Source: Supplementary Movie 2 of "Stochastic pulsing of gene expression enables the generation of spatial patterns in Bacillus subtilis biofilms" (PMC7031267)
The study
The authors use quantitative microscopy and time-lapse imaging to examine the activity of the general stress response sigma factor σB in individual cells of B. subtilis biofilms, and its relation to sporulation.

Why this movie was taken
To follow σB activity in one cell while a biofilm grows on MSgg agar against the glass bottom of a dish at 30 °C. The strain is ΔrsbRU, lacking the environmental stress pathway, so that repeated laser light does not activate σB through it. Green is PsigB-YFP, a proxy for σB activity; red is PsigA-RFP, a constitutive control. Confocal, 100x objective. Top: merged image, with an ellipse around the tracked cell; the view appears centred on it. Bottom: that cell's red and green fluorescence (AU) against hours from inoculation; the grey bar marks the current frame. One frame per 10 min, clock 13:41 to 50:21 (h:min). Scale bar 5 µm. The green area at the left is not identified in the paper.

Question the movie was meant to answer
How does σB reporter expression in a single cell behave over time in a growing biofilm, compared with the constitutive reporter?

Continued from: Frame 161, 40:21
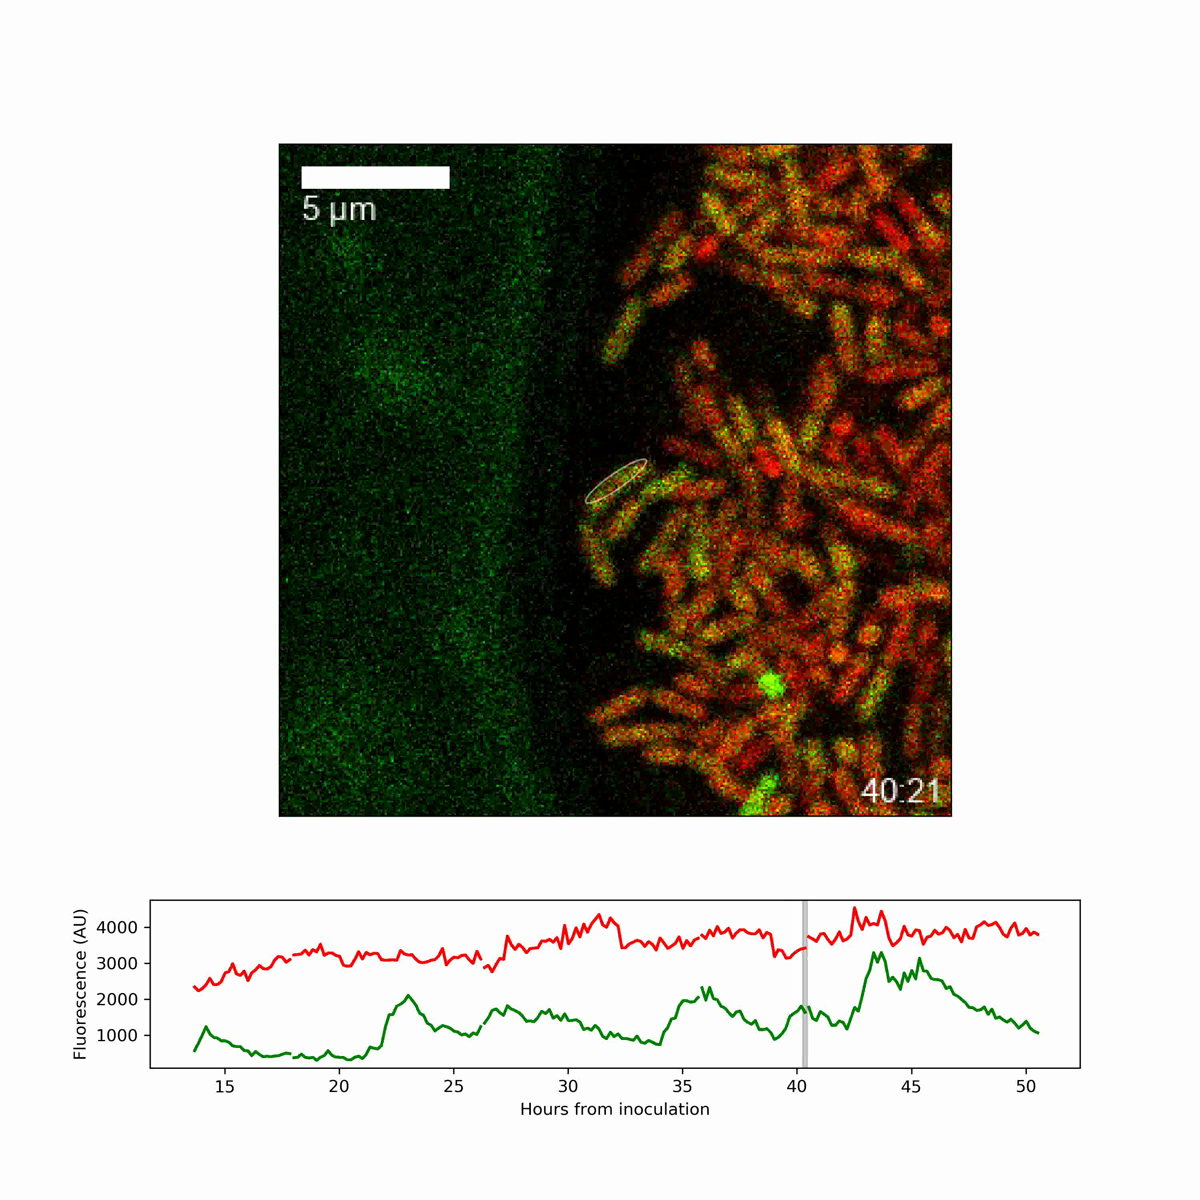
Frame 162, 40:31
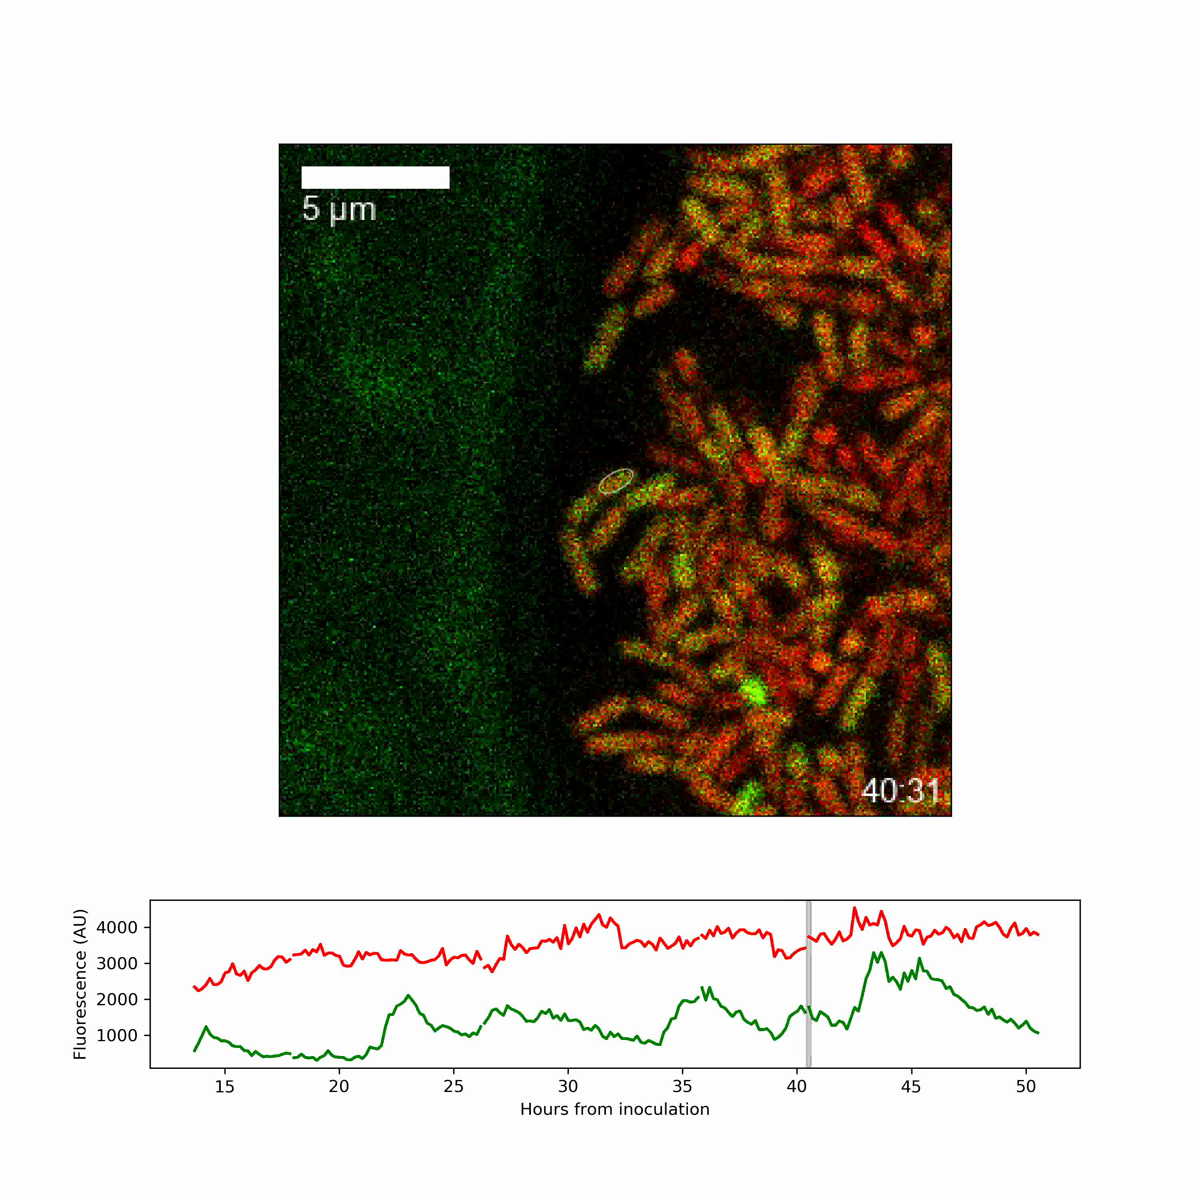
The tracked cell divides while its PsigB-YFP is still raised, so σB reporter expression again proves compatible with division. Where one rod of about 2.5 µm lay at 40:21, two end-to-end rods of roughly 1.3 µm now lie, and tracking passes to the inner daughter, with a break in both traces. The septum was probably built earlier. Near-equal halves fit ordinary midcell division rather than the polar septum of sporulation.

The mother divided much shorter than at 35:51 (about 3.5 µm). Poorer nutrition in the ageing biofilm may contribute, but the 35:51 mother was itself longer than the one at 26:21 (about 3.1 µm), so division size does not simply fall with age. A marked division at this length also makes the unmarked one inferred at 20:51, from a similar length, more plausible.

PsigB-YFP steps from about 1,650 to 1,800 AU, but PsigA-RFP also rises, from 3,400 to 3,750 AU. Such a joint step points to a tighter outline or better focus, not fresh σB activation. Both daughters look YFP-positive, as shared cytoplasm would give, and nearby cells largely keep their σB states.

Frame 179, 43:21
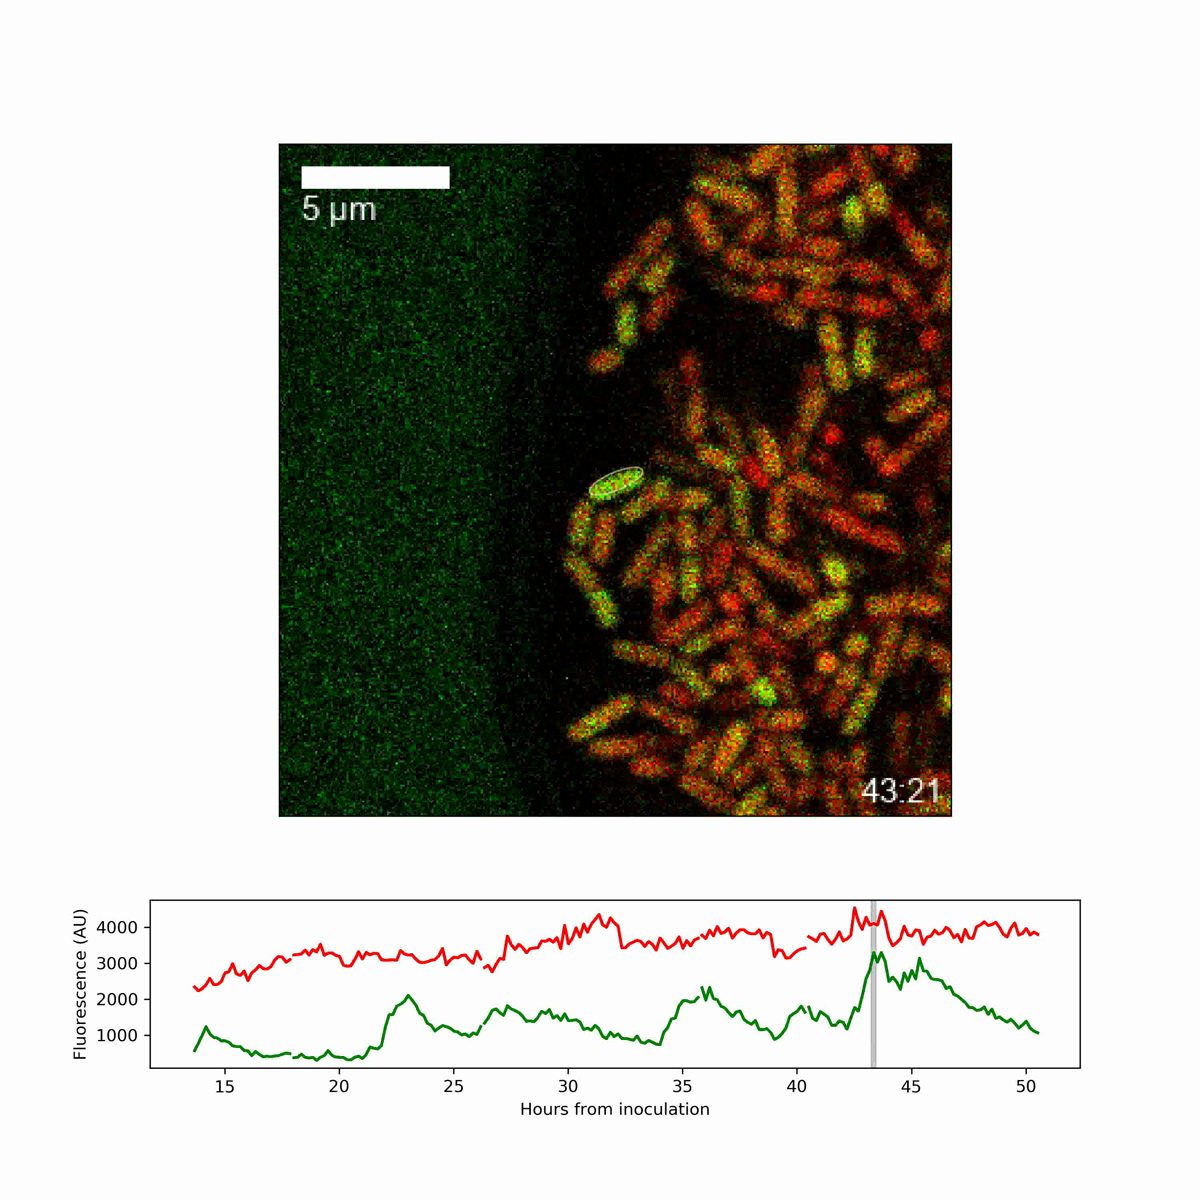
The tracked cell fires its strongest σB activation so far. Until about 42:10 PsigB-YFP slips from roughly 1,800 to 1,200 AU as the cell lengthens from about 1.3 to 1.7 µm; dilution could cause most of this, implying little new σB-driven synthesis. YFP then nearly triples to about 3,300 AU by 43:21, as the cell reaches about 2 µm. PsigA-RFP jumps at about 42:30, perhaps exaggerating the start, but falls back to about 4,100 AU while YFP keeps climbing, so most of the rise is σB-specific. Free σB has probably re-engaged its positive feedback, starting from a partly induced state, and growth continues throughout.

Its sister remains only moderately YFP-positive. Two other marginal rods each resolve into two end-to-end cells, and in each pair one cell becomes clearly more YFP-positive than the other. Such divergence again favours cell-intrinsic triggering, although several marginal cells rising within about an hour could share a permissive cue.

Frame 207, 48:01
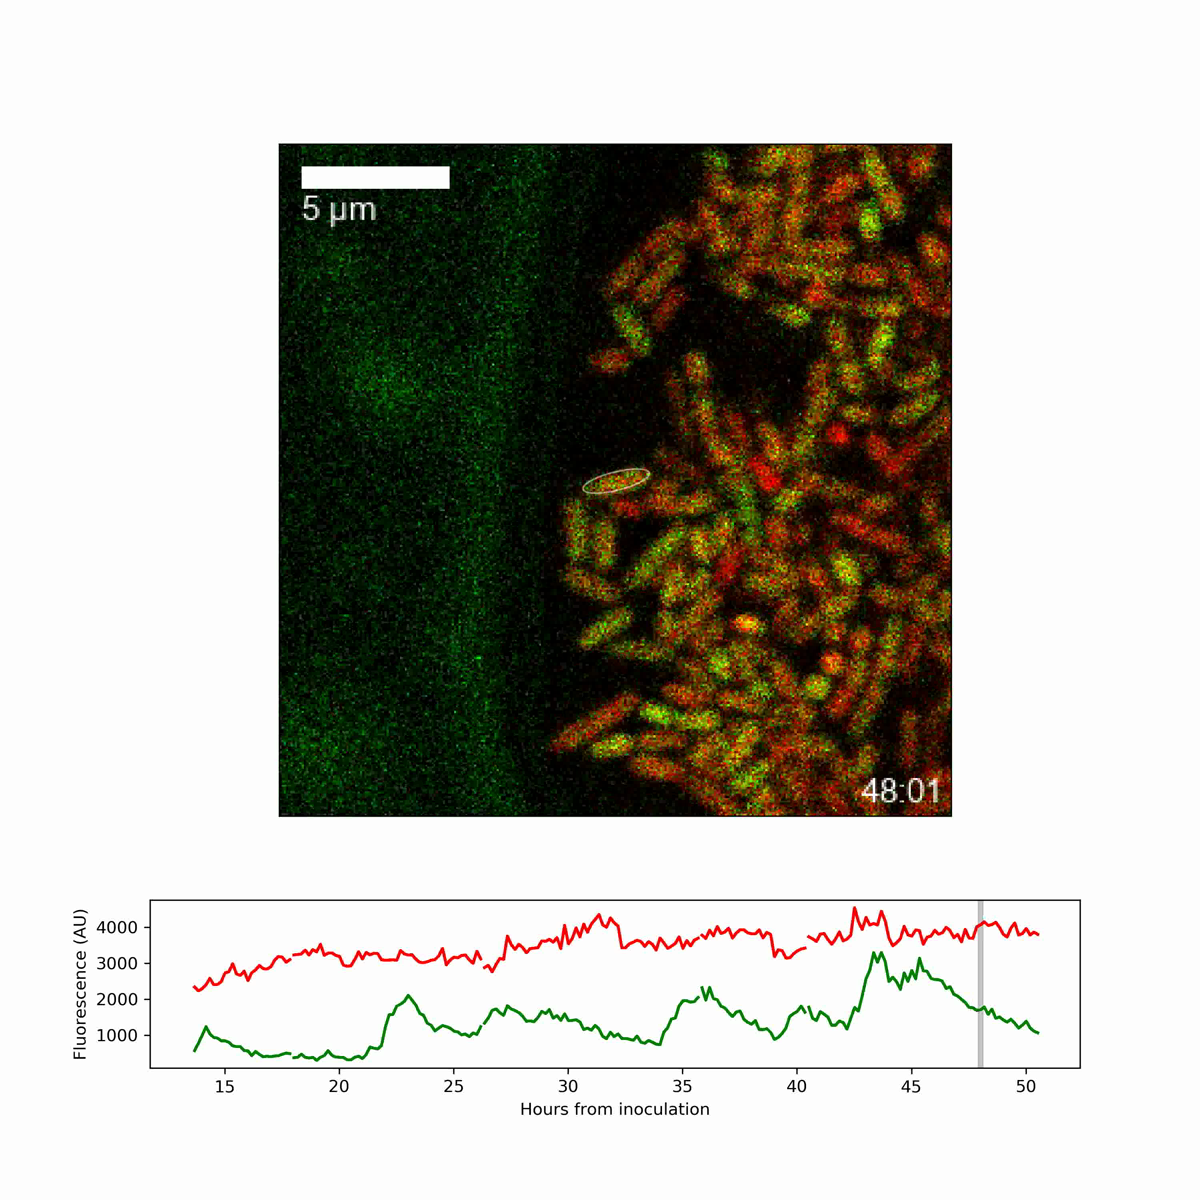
The tracked cell holds its strongest σB activation for about two hours, then shuts it down. PsigB-YFP dips from about 3,300 to 2,300 AU by 44:30, but PsigA-RFP drops from 4,450 to 3,500 AU over much the same time, so a focus or outline change probably exaggerates the dip. YFP recovers to about 3,150 AU near 45:20 with RFP only near 3,700 AU, which suggests renewed σB-driven synthesis and supports a strong pulse. It then falls steadily to about 1,700 AU while RFP ends near 4,000 AU.

The cell lengthens about 15%, mostly before 45:41, and does not visibly divide. Dilution therefore explains little of the fall; RsbW has probably recaptured σB while YFP is lost or bleached. Nor does slow growth by itself keep σB on.

Farther along the margin, one moderately YFP-positive rod becomes RFP-dominated while rods beside it become strongly YFP-positive, so pulsing remains staggered. Nearer, a YFP-positive rod dims and swings away from its end-to-end partner, probably as their shared pole separates.

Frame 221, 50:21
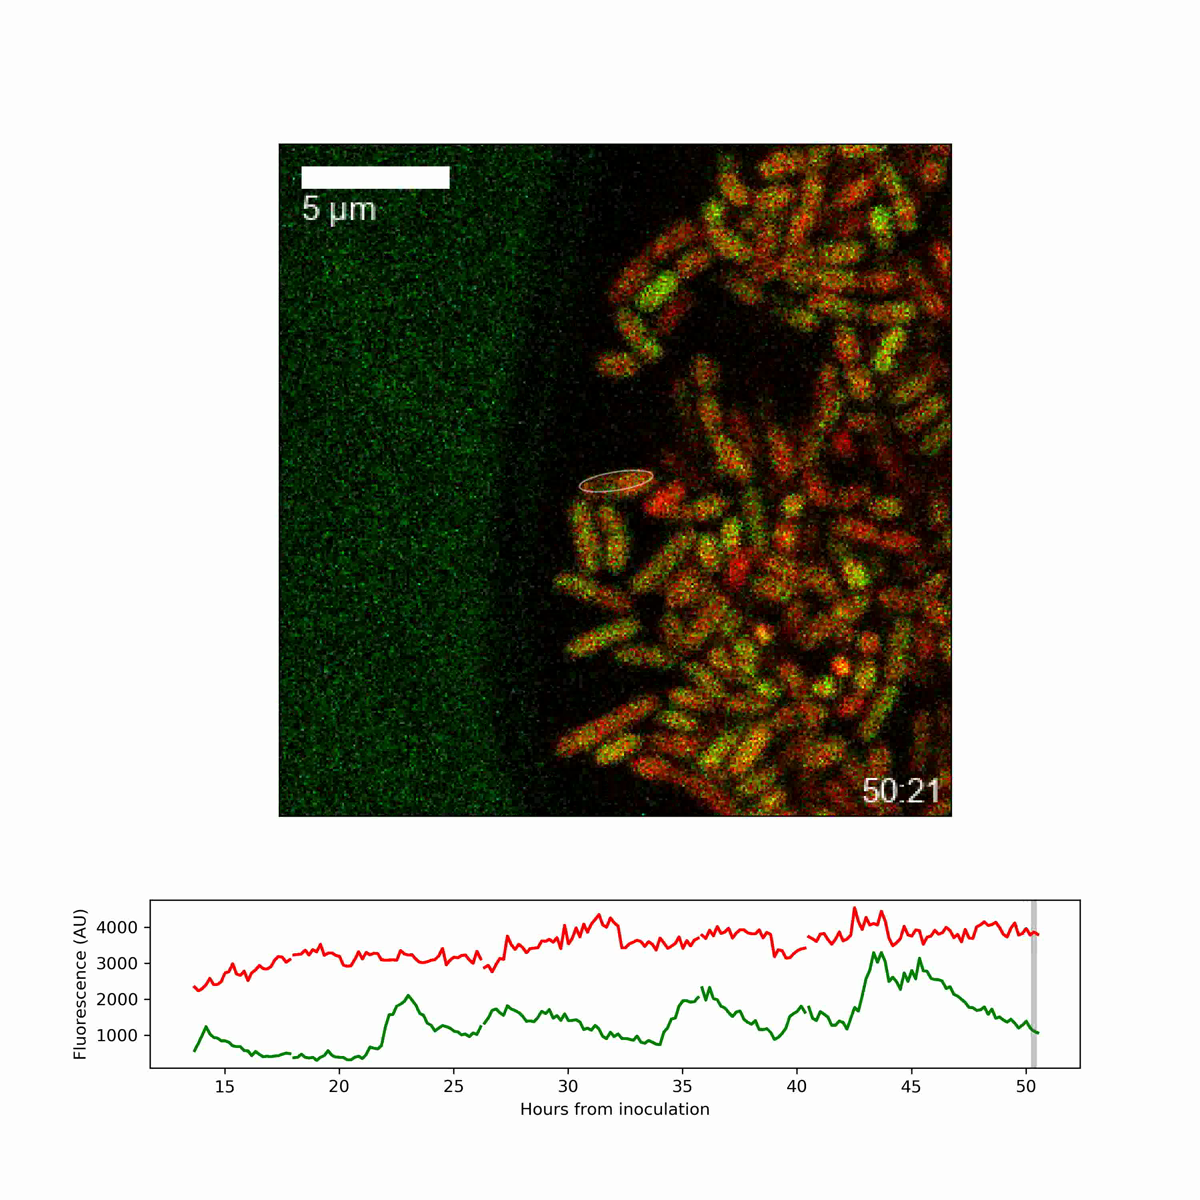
The tracked cell keeps winding down its strongest σB pulse, and the movie ends before it reaches the early floor. PsigB-YFP falls from about 1,700 to 1,050 AU while PsigA-RFP stays near 3,800–4,100 AU. The cell lengthens only about 10% without visibly dividing, so dilution explains little. YFP halves roughly every three to four hours, much as it did after the 45:20 peak, which would fit low synthesis plus steady YFP loss or bleaching. Yet after the second pulse it nearly halved in about an hour, so residual σB activity may be slowing this decline, with RsbW recapturing σB only gradually.

Neighbours remain unsynchronised: a compact YFP-positive rod just inside the margin fades by about 49:31, while another farther along brightens sharply by 50:21.

Across 37 hours, then, this lineage fires σB in repeated, irregular pulses of varying height and keeps dividing between and during them until 40:31, after which it grows without visibly dividing. RFP drifts upward without comparable pulses, so the pulsing is σB-specific.

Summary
In each *B. subtilis* cell, RsbW holds σB inactive until dephosphorylated RsbV captures RsbW. Released σB then induces stress genes and its own operon, providing both amplification and shut-off. Without rsbRU, RsbP–RsbQ is the likely main input; in planktonic cells it drives random σB pulses [PMC7522486].

The tracked lineage showed a brief early rise (about 14:10), then stayed near the PsigB-YFP floor until about 21:00. It pulsed to roughly 2,100 AU at 23:01, rose again to about 1,700 AU by 26:50, and sank slowly. A further pulse reached about 2,300 AU around 35:51. A smaller rise to about 1,700 AU came near 40:00, followed by the strongest pulse, about 3,300 AU at 43:21, with a second maximum near 45:20. YFP was down to about 1,050 AU by 50:21.

The lineage divided visibly at 18:01, 26:21, 35:51 and 40:31, and probably at 20:51, across low and high σB states; no division was seen in the last ten hours. Neighbours also switched on and off, mostly out of step.

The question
PsigB-YFP behaves as irregular, repeated pulses of varying height and duration, whereas PsigA-RFP drifts from about 2,300 to 3,800 AU with smaller fluctuations. Low YFP at 20:51 and high YFP at 35:51, both with strong RFP, show this directly; the trace peaks at 23:01 and 43:21 and the decline to 50:21 complete it.

The movie answers clearly for this lineage, but only partly for cells in general: it quantifies one margin lineage, following one daughter after each division, and a wider view of the same strain (Supplementary Movie 1) shows more YFP along one outer edge than deeper inside. Changes of plane disturb the trough near 39:00 and the dip near 44:30, and an RFP jump blurs the onset at 42:30; over the rise near 40:00 the plane is steady and neighbours' average YFP barely changes, so that rise is probably real. The movie does not establish what triggers pulses, and stable or bleaching YFP blurs the true timing of promoter activity.

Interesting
First, YFP peaks and troughs are generally higher late than early. From about 34:00 the YFP-to-RFP ratio also climbs across the layer, first within a few micrometres of the margin and later deeper, and in Supplementary Movie 1 the YFP-rich edge strengthens after about 32 hours. Energy stress in the ageing biofilm might strengthen pulses, or leftover RsbV might prime them. The late rise is fairly secure, its cause is not, since autofluorescence may also change. Tracking many lineages, with reporter-free controls and rsbP deletion, would test this.

Second, sisters sharing cytoplasm often diverge, yet several adjacent cells switched on around 33:30–34:30. Intrinsic noise may act under a local permissive cue. Divergence is fairly secure; the cue is speculative. Comparing sister and neighbour correlations, alongside an ATP sensor, could separate them.

Third, division size varies without a steady trend (about 3.8, 2.5, 3.1, 3.5 and 2.5 µm, the second inferred), while intervals between divisions are mostly longer late: about 3, 5.5, 9.5 and 4.5 hours, then ten without one. Slower growth as nutrients decline might explain the lengthening, and σB could add to it, but divisions at high YFP show that raised σB does not block the cycle. Confidence is low because few divisions were seen. Measuring division lengths and intervals with a membrane dye in wild-type and ΔsigB cells, with controlled nutrient supply, would test this.

